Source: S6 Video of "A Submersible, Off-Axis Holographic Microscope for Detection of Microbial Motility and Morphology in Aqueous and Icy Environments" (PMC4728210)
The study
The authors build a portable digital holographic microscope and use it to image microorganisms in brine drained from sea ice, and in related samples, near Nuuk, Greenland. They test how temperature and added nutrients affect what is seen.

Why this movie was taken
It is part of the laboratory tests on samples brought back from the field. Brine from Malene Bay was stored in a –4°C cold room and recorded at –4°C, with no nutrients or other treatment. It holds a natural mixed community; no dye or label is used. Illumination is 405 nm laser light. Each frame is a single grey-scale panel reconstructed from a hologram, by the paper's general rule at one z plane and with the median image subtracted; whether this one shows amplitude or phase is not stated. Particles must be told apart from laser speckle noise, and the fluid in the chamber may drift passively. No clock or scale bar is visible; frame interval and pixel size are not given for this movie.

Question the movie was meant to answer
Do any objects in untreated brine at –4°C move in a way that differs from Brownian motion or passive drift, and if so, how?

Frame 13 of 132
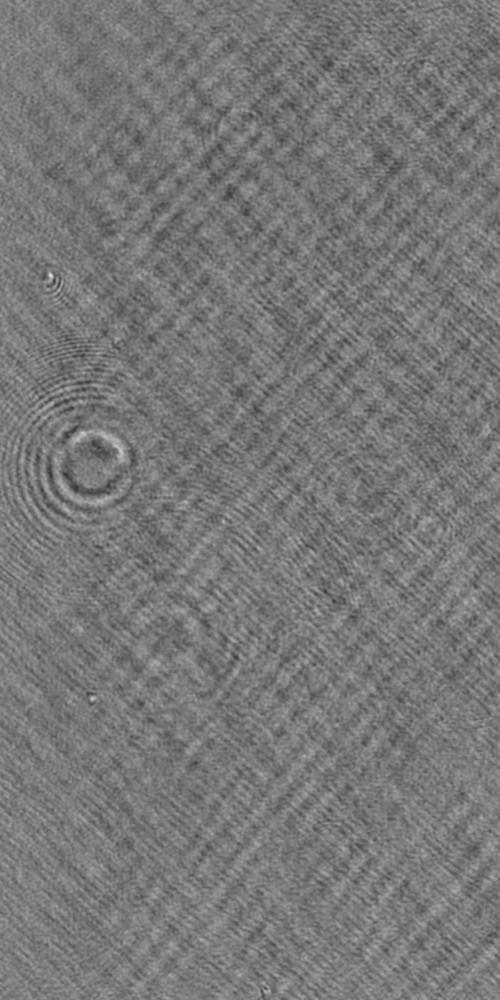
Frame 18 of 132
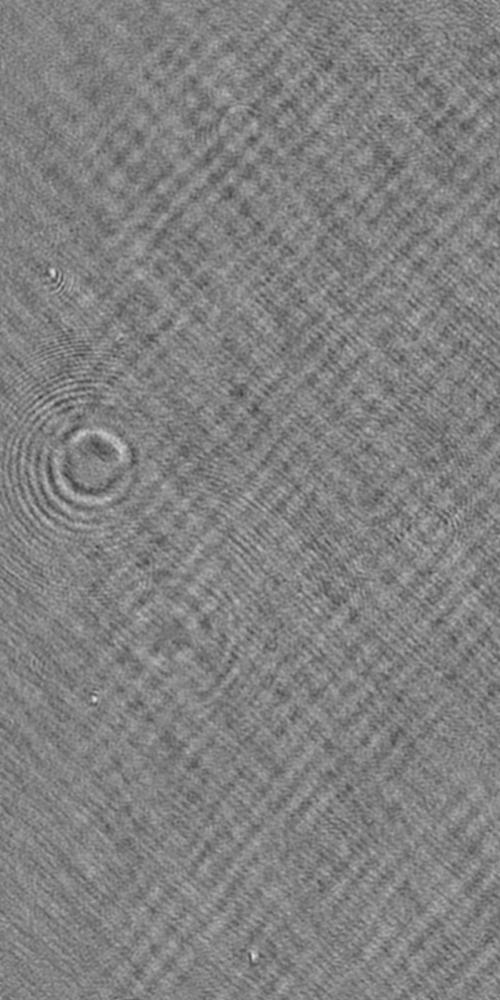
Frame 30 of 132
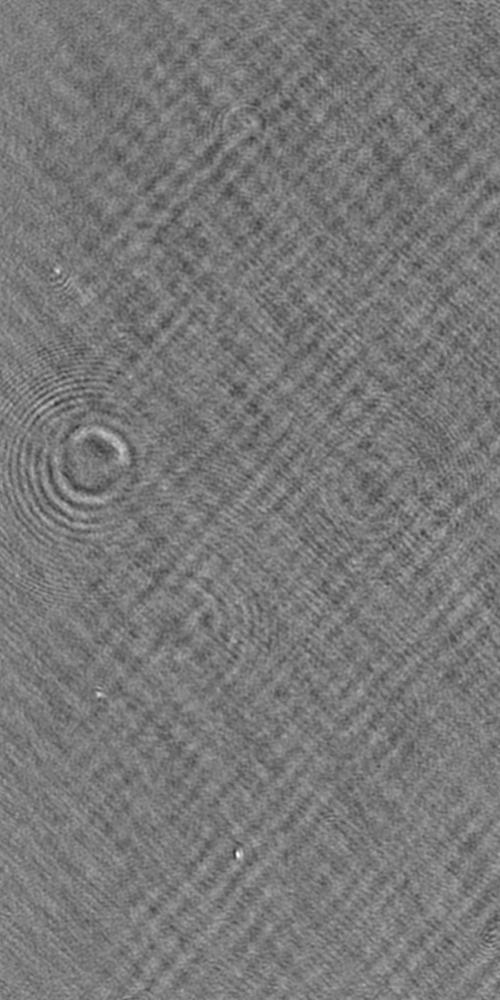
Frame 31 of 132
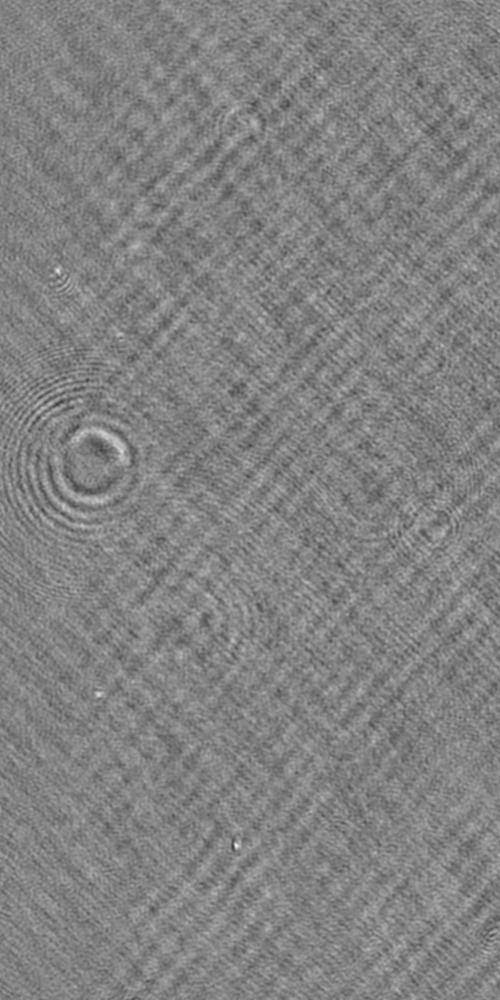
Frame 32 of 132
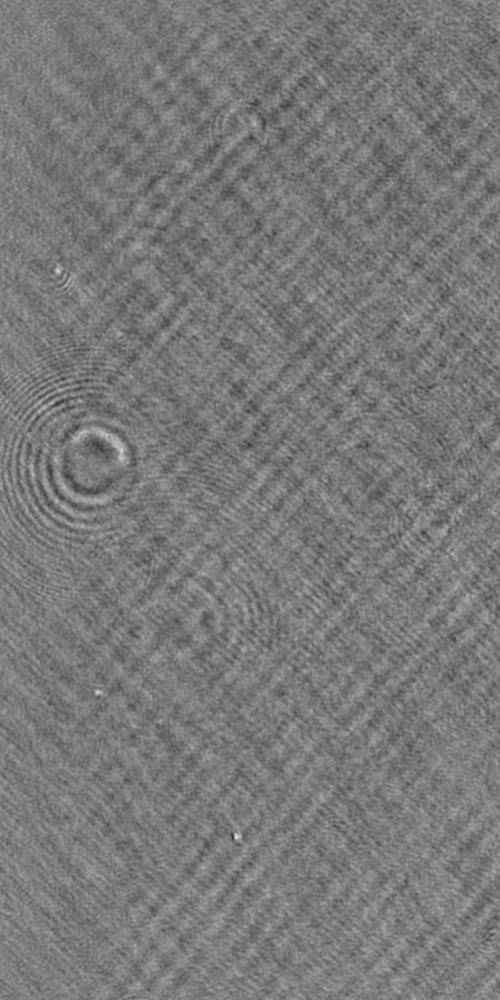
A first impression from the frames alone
One cell swims across nearly the whole field without a stop, reversal or tumble in untreated brine at -4°C. Seen: the cell advances in every new image at a nearly even pace, while the compact particle and fainter speck creep more than ten times more slowly. It moves left while they move right, and later moves right faster than they do. Known: a microbe stops almost at once when thrust ends, and cold, viscous brine raises the cost of swimming. Inference: the cell sustains thrust with no added nutrient and almost no reorientation. This could be a smooth-swimming bacterium or a small flagellate. A long straight run would favour searching wide brine channels over local run-and-tumble searching. The cell type is unknown.

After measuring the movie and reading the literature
Lone microbe swims steadily through sub-zero brine
In this one movie, one microbe in untreated brine at -4°C crossed nearly the whole field in one steady, gently bending run about 17 times faster than two drifting specks, and the source paper already shows this very track.

Some tests that would settle the matter could not be run: there are no killed cells, beads, true clock or depth track for this movie. What follows concerns one cell in one movie.

That cell swims. After setting aside 18 repeated frames, I followed it from the bottom edge to near the top. All 102 steps went upward, and over the cleaner part, to frame 112, they measured 9.5 ± 1.1 px. Two in-focus specks beside the path crept together at 0.52 and 0.56 px per image, about 17 times slower. The cell first moves left while they move right. Passive flow would have to be very local to do this. One caution is that out-of-focus rings do not all share the specks' drift: two do, the largest barely moves, and two gave poor matches.

The path is long but not free of turns. Net over path length is 0.97 to frame 112. There is a kink of about 20-28° near frames 68-71 and an early one of about 15-24° near frames 17-18, with gentler bends later. The main bend remains when drift is subtracted and can be seen in the raw images. After frame 112 the blurred ring makes turning unmeasurable. No reversal is seen, while the same measure finds repeated about-turns in the warmed, fed S8 cell, and S4 shows zig-zags. Reversals shorter than about a quarter second would be missed.

By the scale bar and duration on Fig 8D, the run is about 320 µm at about 12 µm/s (inference). The spot is about 2 µm wide, blur included. The authors' label of prokaryote is plausible, and the image resembles Fig 7B, but a tiny flagellate is not excluded; Fig 6D shows a larger eukaryote with a similar smooth path. Starvation is not shown, since the brine holds natural carbon, and a search strategy for wide channels is untested.

The observation is not new. Fig 8D is the projection of this very cell, with the same ring and specks, and the text and caption report rapid prokaryotic swimming at -4°C. Fig 9 also plots many long tracks without reversal when serine is added, so such tracks are not unusual in this study. Long straight runs are a known bacterial track type. What remains is a speed and a turning record for one cell, too little to support a claim about cold brine communities.

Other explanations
1. Small colourless or weakly pigmented flagellate (about 30%). For: smooth, gently curving run; Fig 6D shows a larger eukaryote at subzero temperature with a similar smooth, unreversed track. Mean square heading change is 0.12 rad² at 40 images, implying rotational diffusion near 0.005 rad²/s if the timing holds, below my rough 0.05-0.4 for a bare 1-2 µm sphere; a bacterium with a long flagellum would also fit. Against: small, bright, no dark core. 2. Passive flow, bubble or sinking/rising particle (about 4%). For: the direction of gravity is unknown and drift varies among rings. Against: 17 times faster than specks beside it, with uneven sideways velocity. 3. A bacterium that does reverse or turn but was caught between turns (about 40% within the prokaryote reading, not exclusive): one 27 s sample cannot give a turn rate; back-steps shorter than about 0.26 s would be missed; kinks at frames 17-18 and 68-71 could be weak turns. 4. Playback artefact (under 1%): the 18 repeats are inserted copies and cannot create the motion.

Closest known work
PMC4728210 (opened): the same cell and track, called rapid prokaryotic swimming. Left over: only speed and turning numbers for 1 cell. PMC9069135 (opened passages): holographic tracking of Bacillus subtilis, with long straight runs as one of four track types; differs in species and in warm temperatures. PMC12173485 (opened passages): marine bacteria mostly have one flagellum and often run and reverse; a modelling study. PMC11858272 (opened passages): Colwellia 34H makes flagellin at -5°C; no swimming tracks. PMC3812076 and PMC3909247: search abstracts only. Earlier subzero Colwellia motility work is recalled, not found in the searches.

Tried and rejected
A brightest-pixel reference tracker lost both specks; template matching held them, minimum correlation 0.90 and 0.66. A helical path: sideways wobble sd 3.8 px spread over periods of 17-34 images, no clear single period. Chamber jolts as the cause of bends: they persist after subtracting speck motion. 'No reorientation': rejected for kinks at 17-18 and 68-71. My first statement that 23° was the largest bend was too narrow: shorter windows give up to 28° before frame 112 and noisy values to 35° after it. The S8 track has jitter, so its turns are used only qualitatively.

